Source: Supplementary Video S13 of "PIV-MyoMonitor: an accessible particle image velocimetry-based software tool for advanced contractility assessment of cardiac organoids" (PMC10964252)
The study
The authors wrote software that measures contraction from ordinary videos of beating heart cells. It matches small image windows between consecutive frames (particle image velocimetry) to calculate how fast each part moves. They try it on human iPSC-derived cardiomyocyte models: single cells, monolayers, engineered heart tissues and organoids.

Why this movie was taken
It is the heatmap output for an engineered heart tissue, made by casting day 20 cardiomyocytes in fibrin and Matrigel with PDMS posts and recorded at day 30. No drug is mentioned. This is a computed map, not fluorescence: colour gives the size of the local displacement velocity, from dark blue (0) to dark red (above 160 on the bar; unit not printed, probably µm/s). It shows speed, not direction, so contraction and relaxation can both raise it. Single panel with a frame counter above; frame interval and spatial scale are not given. The file has no caption; identification rests on its number and the text.

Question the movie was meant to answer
How is motion distributed across the tissue, and how does it change over time as the tissue beats?

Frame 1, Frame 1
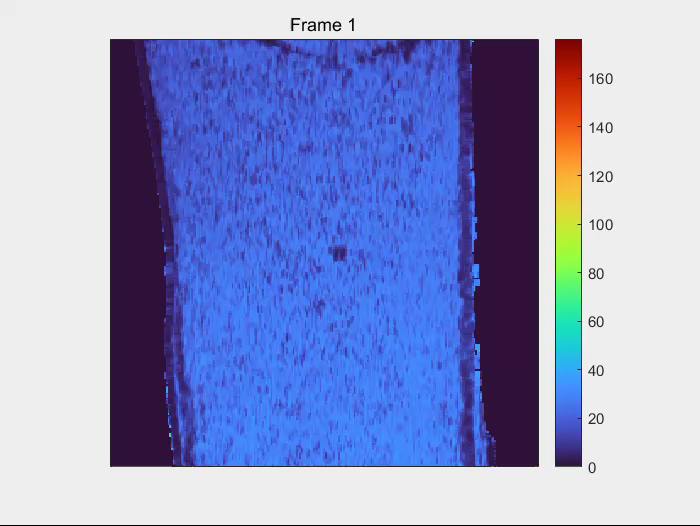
The system is a strip of engineered human heart muscle: iPSC-derived cardiomyocytes that have remodelled a fibrin and Matrigel gel into a tissue held by flexible PDMS posts. In such tissues, an action potential spreads from cell to cell through gap junctions, calcium entry triggers further release from the sarcoplasmic reticulum, and myosin pulls on actin so that the sarcomeres shorten. The posts bend under the load (PMC12683227); as calcium is pumped away, stored elastic energy in the posts and matrix helps re-lengthen the muscle. The map asks whether the whole strip moves together, and how fast, through each beat.

At this moment the tissue moves slowly, mostly at about 18–28 on a scale that runs past 160, and it is probably swaying, not beating. In the paper's companion brightfield video of the same tissue (Video 12), whose motion matches this map frame for frame, nearly the whole strip moves sideways in one direction, with no measurable shortening or narrowing. Speed rises along the long axis away from the curved boundary, which is probably at a post, as expected of a strip that pivots near its anchor. The low-speed margins may partly reflect poor window matching at the tissue edge. Speed alone could not tell this sway from early shortening or late relaxation.

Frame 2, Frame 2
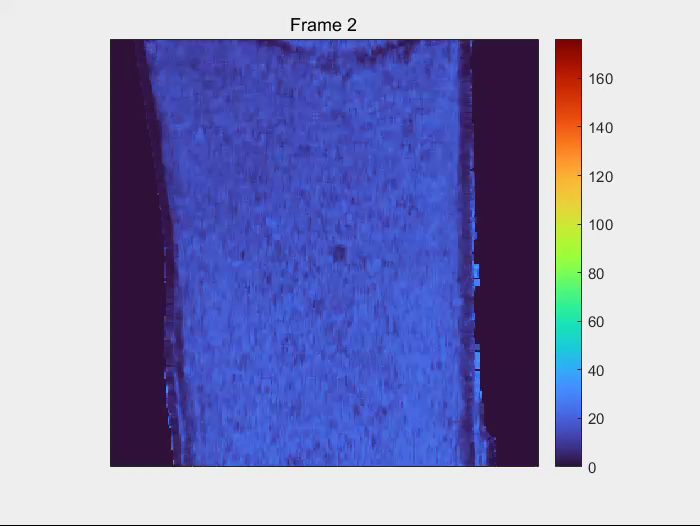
The muscle strip is slowing down as a unit: most of the tissue drops from about 18–28 to 13–19 within one frame interval, with no region speeding up to compensate. In the companion video it still moves sideways in the same direction and keeps its shape, so a sway is losing speed, probably because the posts and the surrounding medium resist it. The mild rise in speed away from the curved boundary persists at the lower level, so a pivot near the probable post still fits.

Because the tissue neither shortens nor re-lengthens measurably, the cardiomyocytes are probably between beats, with low calcium and few cycling cross-bridges. The shared fall in speed therefore says nothing about synchronous electrical activation: a continuous matrix carries passive motion across the whole strip.

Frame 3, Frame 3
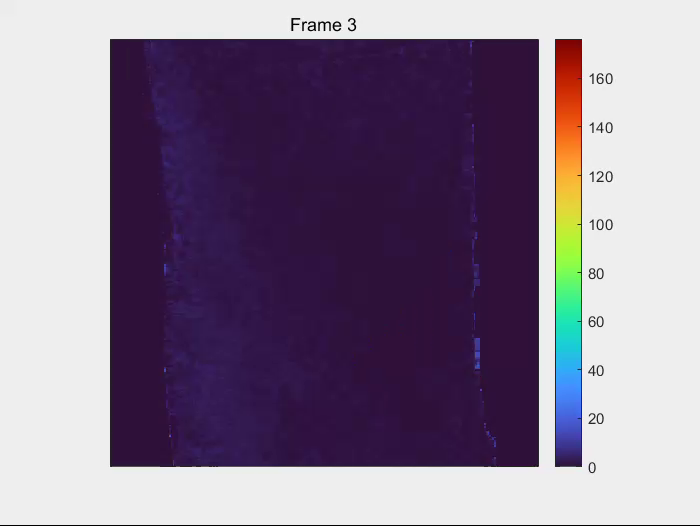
The muscle strip has now almost stopped moving. Nearly all of it falls from about 13–19 to below about 5, confirming that the slowing in the last interval was real and not fluctuation. The mild lengthwise gradient disappears along with the motion, so it belonged to that movement and was not a fixed feature of the map. A very faint residual speed persists along one long flank, close to the measurement floor.

At peak shortening, myosin force balances the post load and velocity also passes through zero, but the companion video shows no accumulated shortening here, so that reading does not fit. The standstill is either the turning point of the sideways sway or the end of it, while passive tissue tension balances the posts. Prompt motion in the opposite direction would favour a turning point.

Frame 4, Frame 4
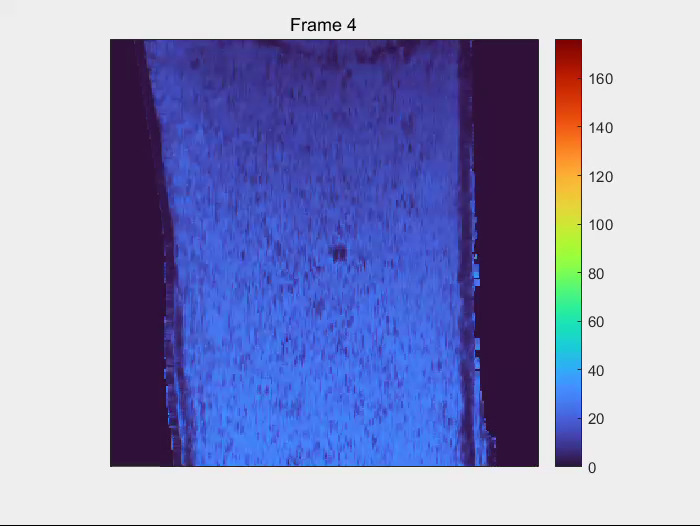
The muscle strip is moving again after only one near-still frame, and it restarts as a unit: nearly the whole width rises from below 5 to about 10–26. In the companion video it now moves sideways in the direction opposite to frames 1–2, still without changing shape. The pause was therefore the turning point of a swing, not peak shortening, and the muscle is probably still at rest between beats while posts and stretched matrix return the energy of the swing.

The lengthwise gradient returns with the motion, slowest near the curved boundary and fastest far from it, supporting a pivot near a probable post there. Joined tissue cannot easily contain isolated still cells, so the scattered slow specks and small central patch are probably window-matching failures, not quiescent cardiomyocytes.

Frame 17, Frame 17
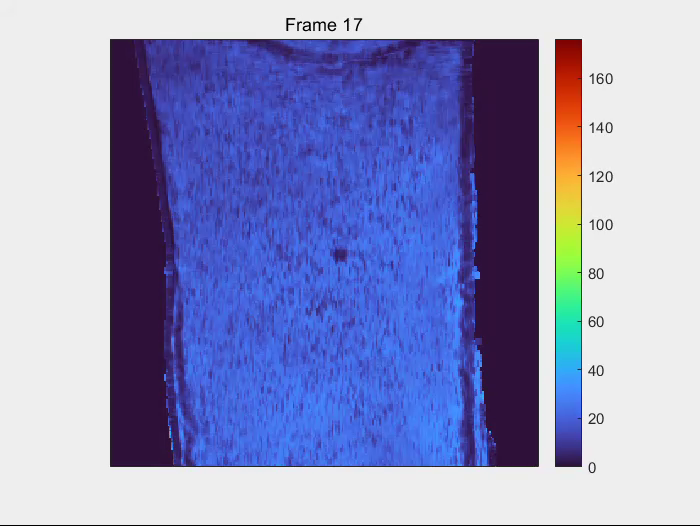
The muscle strip contracts: this interval holds the shortening phase of a beat. The sideways swing first grows to about 45–55 along one far-end flank by frame 6. From frame 7 the tissue itself deforms. In the companion video the far-end flanks move toward each other around a nearly still patch, while tissue beside the curved boundary is pulled along the strip toward the far end, peaking at about 55–70 at frame 11. By frame 17 the visible tissue has shortened by about 0.5% lengthwise, and its interior has drawn together by about 0.9% across. Calcium-driven cross-bridge cycling is the expected cause, although the map reports only motion.

The still patch is the point on which surrounding muscle converges, not silent tissue. The post end travels farthest, so a post there must yield lengthwise even though it limits sideways swing. Motion brakes to about 5–20 at frame 16, when muscle force probably comes to match the rising load. The 14–24 at frame 17 is mainly another sideways sway, with shape near peak shortening. Flank differences partly reflect the added swing, and no activation front is resolved.

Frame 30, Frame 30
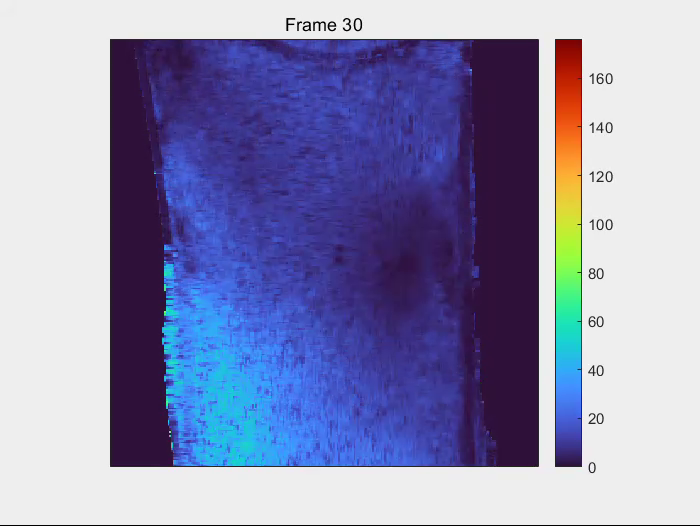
The muscle strip holds its shortened shape for about three frames and then relaxes. During frames 18–20 it sways sideways, at 40–50 along one far-end flank, with little change in shape. From frame 21 the companion video shows the far-end flanks moving apart around a still patch, and at frames 25–26 tissue beside the curved boundary recoils toward that boundary at about 35–50. By frame 30 more than four-fifths of both the narrowing and the shortening has been undone. That fits calcium returning to the sarcoplasmic reticulum and cross-bridges detaching while bent posts and stretched matrix pull the muscle back out. Most of the strip now moves at about 5–20, while the first flank still moves at 40–45.

The near-still zone wanders from the opposite flank through the middle, returns to the far end, and now lies midway along the opposite flank. Cardiomyocytes would not switch off in such a roaming patch; it marks where widening, recoil and rotation of the strip cancel. The two rises are therefore an added swing followed by recoil, not two beats. The flank that keeps moving swings farther as the strip turns, so its speed need not mean stronger muscle.

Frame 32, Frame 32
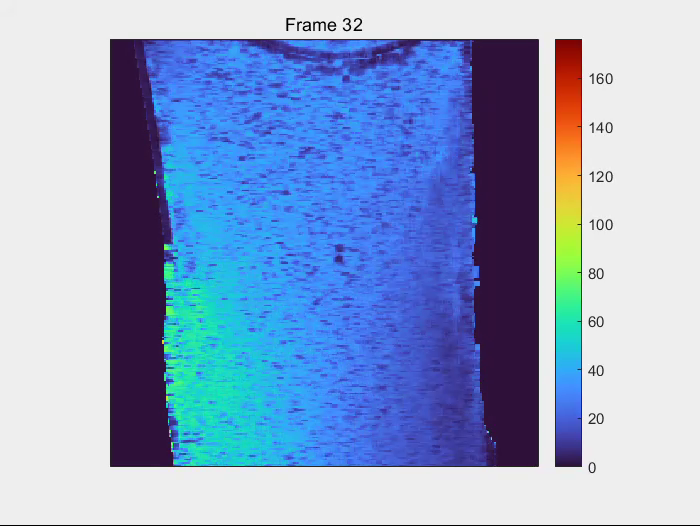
The muscle strip is still recoiling from the beat, first slowly and then in an abrupt step. The moving flank eases to about 30–38 at frame 31 while the middle quiets to about 10. Within one further frame interval most of the tissue jumps to about 20–45 and that flank to about 50–60. In the companion video this motion runs lengthwise toward the curved boundary, opposite to the pull during contraction, while the last of the narrowing is still being undone. Stored energy in the bent post and stretched matrix is therefore a better cause than new calcium release; the suddenness probably comes from sway adding to the recoil.

The flank leads because the strip turns as it returns, so its speed need not reflect local muscle strength or a conduction delay. The near-still patch midway along the opposite flank is now moving, and the slowest tissue lies farther along that flank, supporting cancellation of motion over quiescent cells.

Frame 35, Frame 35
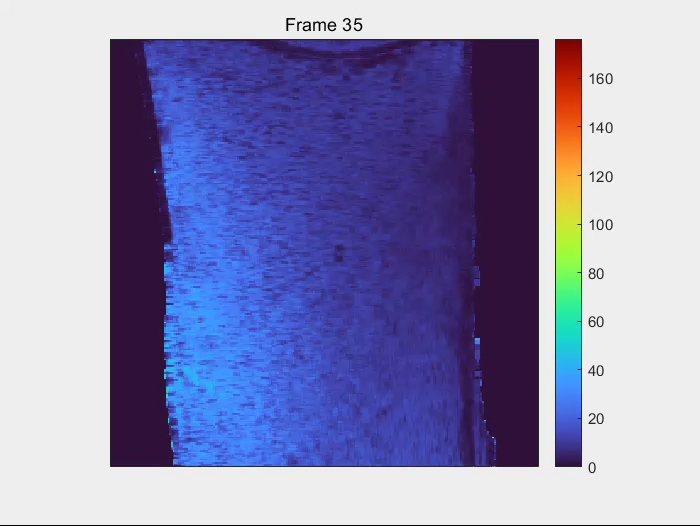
The muscle strip completes a strong pulse of recoil and slows again as a unit. Speed rises for one more frame interval, to about 70–75 along the active flank, 40 through the middle and 30–35 along the opposite flank. Within the next two intervals it falls to about 30 on the active flank and 7–15 elsewhere. The companion video shows the whole strip moving toward the curved boundary as it turns, and by frame 34 the interior has regained its resting width. The tissue is therefore probably in late relaxation, with few cross-bridges left and the post and matrix returning most of it toward rest length.

The motion starts and stops too abruptly for smooth elastic recoil alone, so a lengthwise swing probably rides on it. All regions peak together, as expected when joined tissue is carried by its anchor. The opposite flank is slowest because the rotation and lengthwise return partly cancel there.

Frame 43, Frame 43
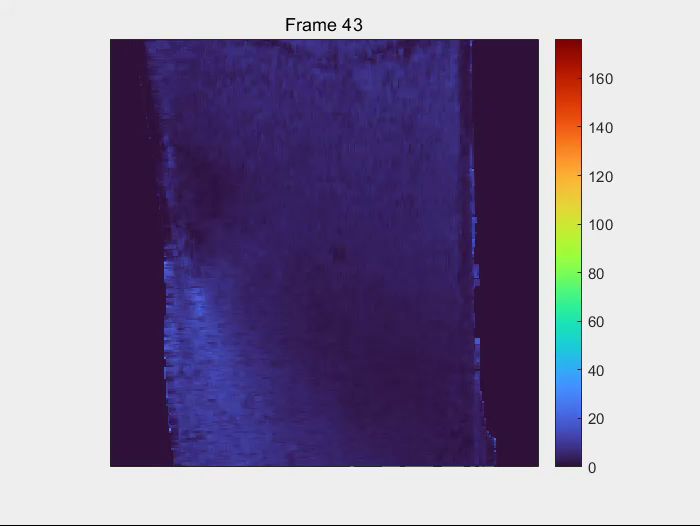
The muscle strip finishes recoiling and settles close to rest. Straight after the dip it moves again: the active flank reaches about 43–50 and most of the rest about 15–30, below the earlier pulse. In the companion video this second rise runs in the same general direction as the first, back toward the curved boundary and outward along the active flank. It is therefore another step of one recoil, not recoil following a new shortening. Width is already restored, while the tissue remains about 0.15% short lengthwise, so the muscle regains its length more slowly than its width. Viscous resistance of the matrix or a few lingering cross-bridges could cause that lag.

Motion then dwindles to small, mostly sideways shifts of about 8–25 that reverse between frames 39 and 41, and finally falls below about 5 over most of the strip. The faster tissue moves from the far end to the flank near the curved boundary, and the active flank even holds the slow patch for a time, which suits passive settling. The strip is probably entering diastole.

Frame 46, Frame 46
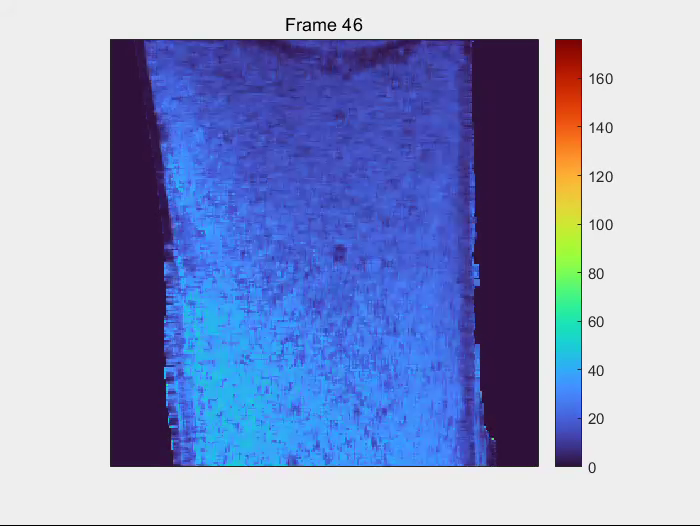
The resting muscle strip is set swinging after a brief quiet, but no beat is visible yet. It stays below about 10 almost everywhere for three frames, with weak residual motion, up to about 10–15, along one flank. Within one further frame interval the whole tissue moves: about 13 near the curved boundary, 28–34 across most of the far end and 40 along the flank that never quite settled.

The companion video shows sideways movement combined with a small shift away from the curved boundary. The tissue does not shorten; its last lengthwise shortening continues to ease by a few hundredths of a percent. An abrupt jump in speed can thus come from sway without calcium release. Stronger motion far from the curved boundary fits a strip pivoting near its probable post. Free swinging or a knock to the dish could start it; the map cannot say which.

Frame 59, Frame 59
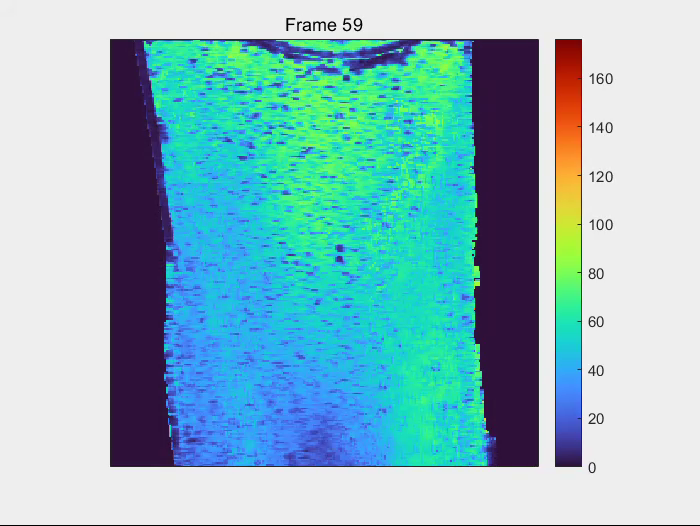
The muscle strip begins a second contraction, about 49 frames after the first began at frame 7. Until frame 55 it swings sideways: pulses reach about 30–45 at frames 47 and 51, then 60–75 on one far-end flank at frame 55. The companion video shows these pulses alternating in direction with almost no change of shape, so the muscle is probably still in diastole.

At frames 56–57 the far-end flanks begin to draw together around a still patch, and the strip starts to shorten. Tissue beside the curved boundary is then pulled toward the far end, reaching about 60–75 at frame 59, while one far-end flank reaches a similar speed at frame 58. This repeats the sequence of frames 7–11, as expected when cross-bridges recruited across the strip pull in the flanks and bend the post. The apparent two steps are thus a sideways swing followed by active shortening, not load passing along the muscle. Pacemaker-like depolarisation, common in iPSC-derived cardiomyocytes, or external pacing could set the interval; one interval cannot prove rhythm.

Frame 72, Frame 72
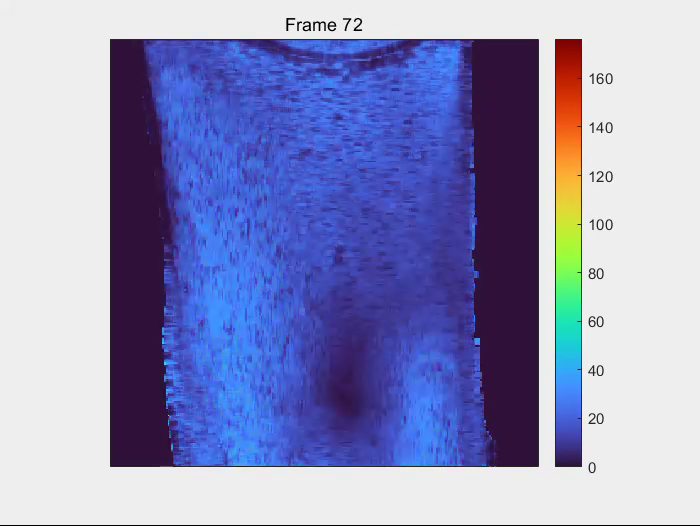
The muscle strip completes its contraction, then begins to relax, while two sideways swings dominate the speed. Tissue beside the curved boundary slows from about 50–65 to 30–45 over frames 60–63, and shortening reaches its peak near frames 66–69, about 0.5% lengthwise and 0.9% across, matching the first beat. Muscle force then probably balances the load of the bent post.

The far end reaches 65–80 on one flank at frame 62, quiets by frame 65 to 16–20 there and less on the opposite flank, and repeats almost the same map at frame 67. In the companion video the two pulses run sideways in opposite directions, so they are a swing out and back, not two twitches; the mismatched bands along the long edges agree.

In frames 69–72 the far-end flanks move apart around a still patch, one of them reaching 45–60 at frame 71. This is the reverse of the contraction pattern: the tissue is widening as cross-bridges presumably detach.

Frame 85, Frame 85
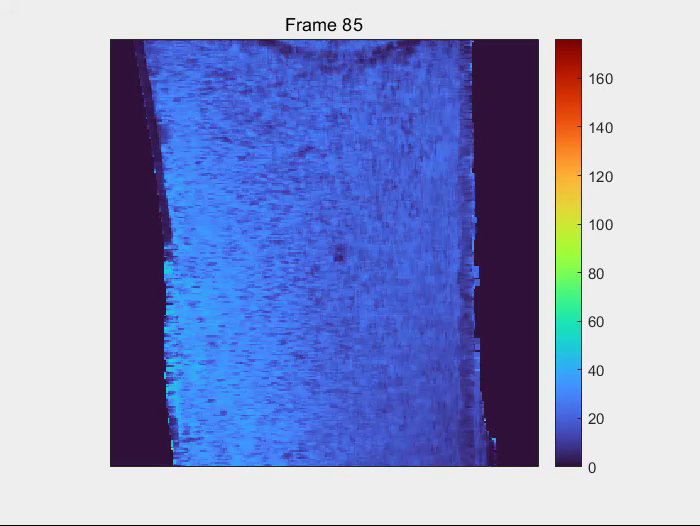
The muscle strip relaxes throughout this interval. At frames 73–74 one far-end flank moves outward at about 50–70 while the opposite flank moves at about 10–20. Two frames later tissue beside the curved boundary recoils toward that boundary at about 35–45, and a slow patch forms at the far end. Both axes are then returning toward rest in the companion video, so these two steps are widening and recoil, not a new shortening.

The leading flank next moves at about 45–57 through frames 79–83, easing to about 32 as speed evens out across the width. Here the whole strip returns lengthwise and turns, which makes one flank faster than the other. The same order of widening, post recoil and late flank-led return followed the beat at frame 7. The interior regains its width by about frame 83, while roughly a third of the lengthwise shortening remains at frame 85. Cross-bridge detachment and elastic recoil of posts and matrix would explain the return; the slower lengthwise recovery may reflect the load of the post or viscous matrix.

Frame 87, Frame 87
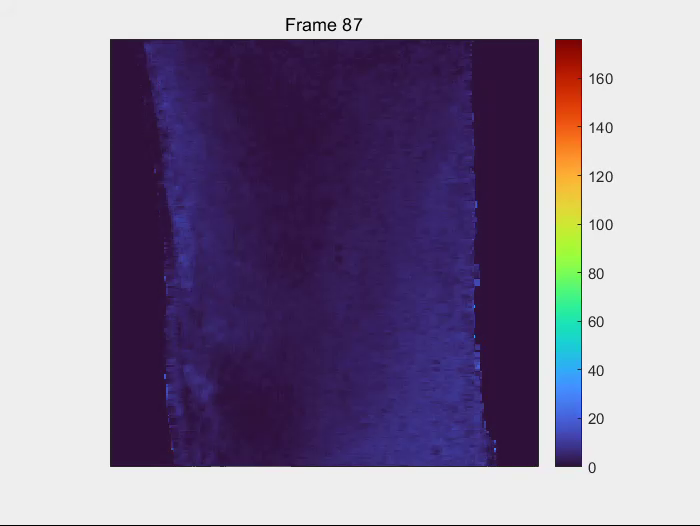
The muscle strip brakes almost to a standstill, ending its recoil from the beat. In one frame interval it slows to about 10–15 and loses most of the difference between flanks; in the next it falls below about 5 through the middle and to roughly 2–8 along the flanks. The companion video shows resting width regained but a small lengthwise shortening, about 0.15%, still present. Late relaxation is therefore the best reading: few cross-bridges probably remain, and the muscle is nearing diastolic length.

The remaining motion on both sides of a nearly still lengthwise band suggests slight widening or rotation as passive tension in the matrix and posts rebalances, not that central cardiomyocytes stopped first. The steep final stop lacks the long tail of purely viscous recoil, probably because sway ends or reverses together with it.

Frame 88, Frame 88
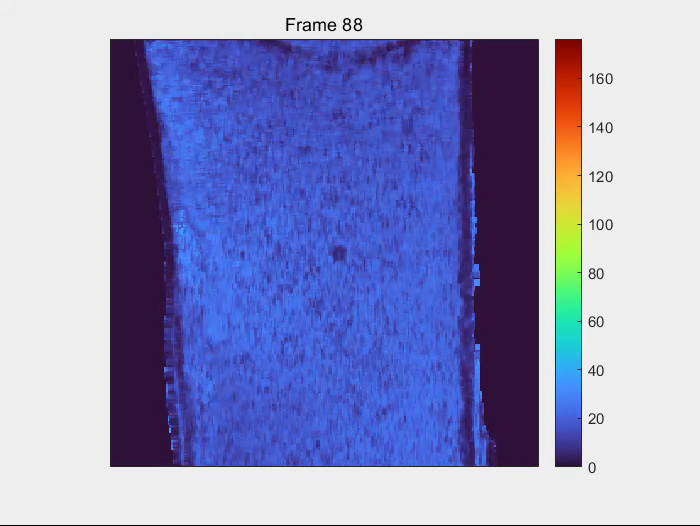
The muscle strip starts moving again after a single near-still frame, but as a sway, not a beat. The whole tissue rises to roughly 15–22 in one frame interval, nearly evenly across the width and only slightly faster away from the curved boundary.

Shortening or re-lengthening muscle must contain differences in velocity, because its parts move relative to one another. This even map therefore suggests that the strip is carried mostly as one body, and the companion video agrees: it shows mainly sideways and slight lengthwise movement with almost no change of shape. Bent posts releasing stored energy could carry it, as could movement of the dish. The lengthwise band and moving flanks have gone, so that slight rotation or width change was brief.

The last contraction began 32 frames ago, well short of the 49 frames between the first two beats, so a resting muscle is expected here if that interval repeats.

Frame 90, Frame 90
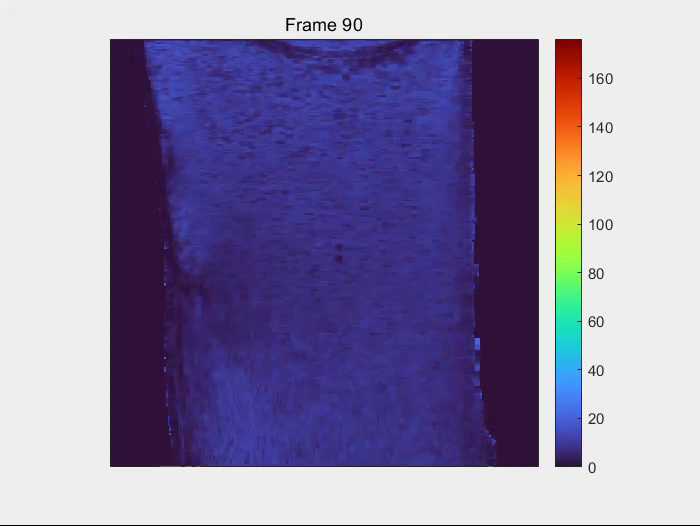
The muscle strip does not build the restart into a beat: it holds about 15–20 for one more frame interval, then slows to roughly 5–11. A synchronous contraction, with newly recruited cross-bridges, should drive speed upward and draw the flanks together; the companion video shows neither. A brief swing on the posts fits better, because the strip moves almost evenly; movement of the dish remains possible.

As the swing fades, the tissue no longer moves as one body. A nearly still patch forms midway along one flank, while tissue beside the curved boundary moves at about 10–12. The mismatch now concentrates at the curved boundary, suggesting that the remaining motion there is more lengthwise. The visible tissue lengthens slightly, by a few hundredths of a percent, so the slow end of relaxation is probably still under way beneath the sway. Motion cancels at the still patch; locally inactive cardiomyocytes are less likely.

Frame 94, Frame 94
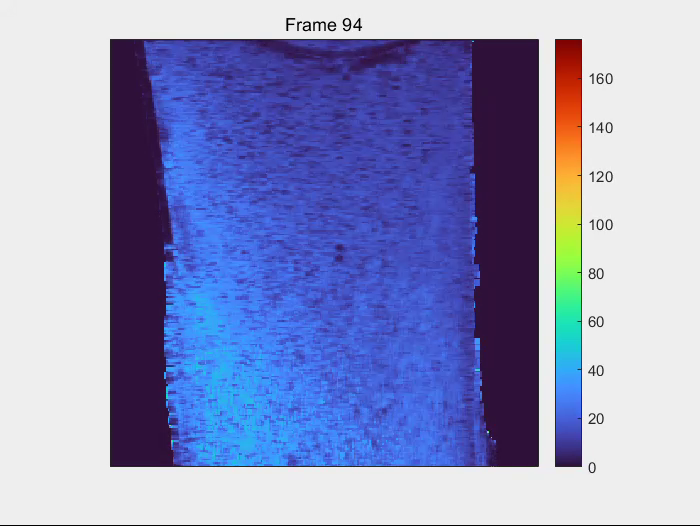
The resting muscle strip swings and turns again, while its last lengthwise shortening eases away. Far-end speed builds over four frame intervals, from about 7–11 to 20–25, and finally to 35–40 along one flank against 20–25 on the opposite side. Such a sustained rise might suggest newly recruited cross-bridges, but the companion video shows the tissue lengthening slightly, from about 0.10% to 0.04% short, without drawing in its flanks. A passive swing with slow elastic recovery therefore fits better than contraction: energy stored in posts and matrix can speed one region up without new myosin force.

The moving flank held the nearly still patch at frame 90, so the patch was a temporary pivot, not inactive cardiomyocytes. Tissue beside the curved boundary nearly stops at frame 93, then recovers to about 11–22. Its mismatched band sharpens as the one along the opposite long edge fades, suggesting that sideways motion gains a lengthwise component.

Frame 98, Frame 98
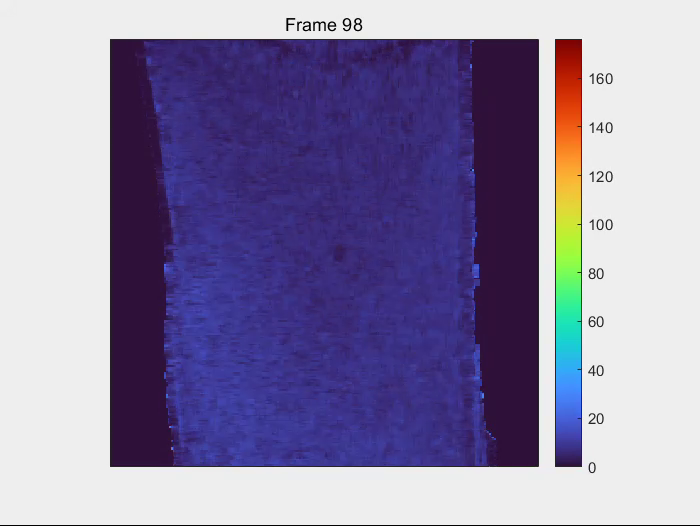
The muscle strip's swing dies away, probably as a damped rocking on the posts. The leading flank falls from about 35–40 to 20–24 in one frame interval, then to about 5–10 for two frames. Meanwhile the opposite flank holds about 10–13, and tissue beside the curved boundary dips to about 5, recovers to 11–15, then slows again. Speed passing from one part to another suggests a pivot shifting across the strip as bent posts and stretched matrix exchange stored energy, not cardiomyocytes relaxing in sequence.

The companion video shows the last lengthwise shortening and the slight rotation left by the beat both fading to nothing by about frame 97. The muscle has thus regained its resting shape, though the tissue still creeps at about 6–11 nearly everywhere.

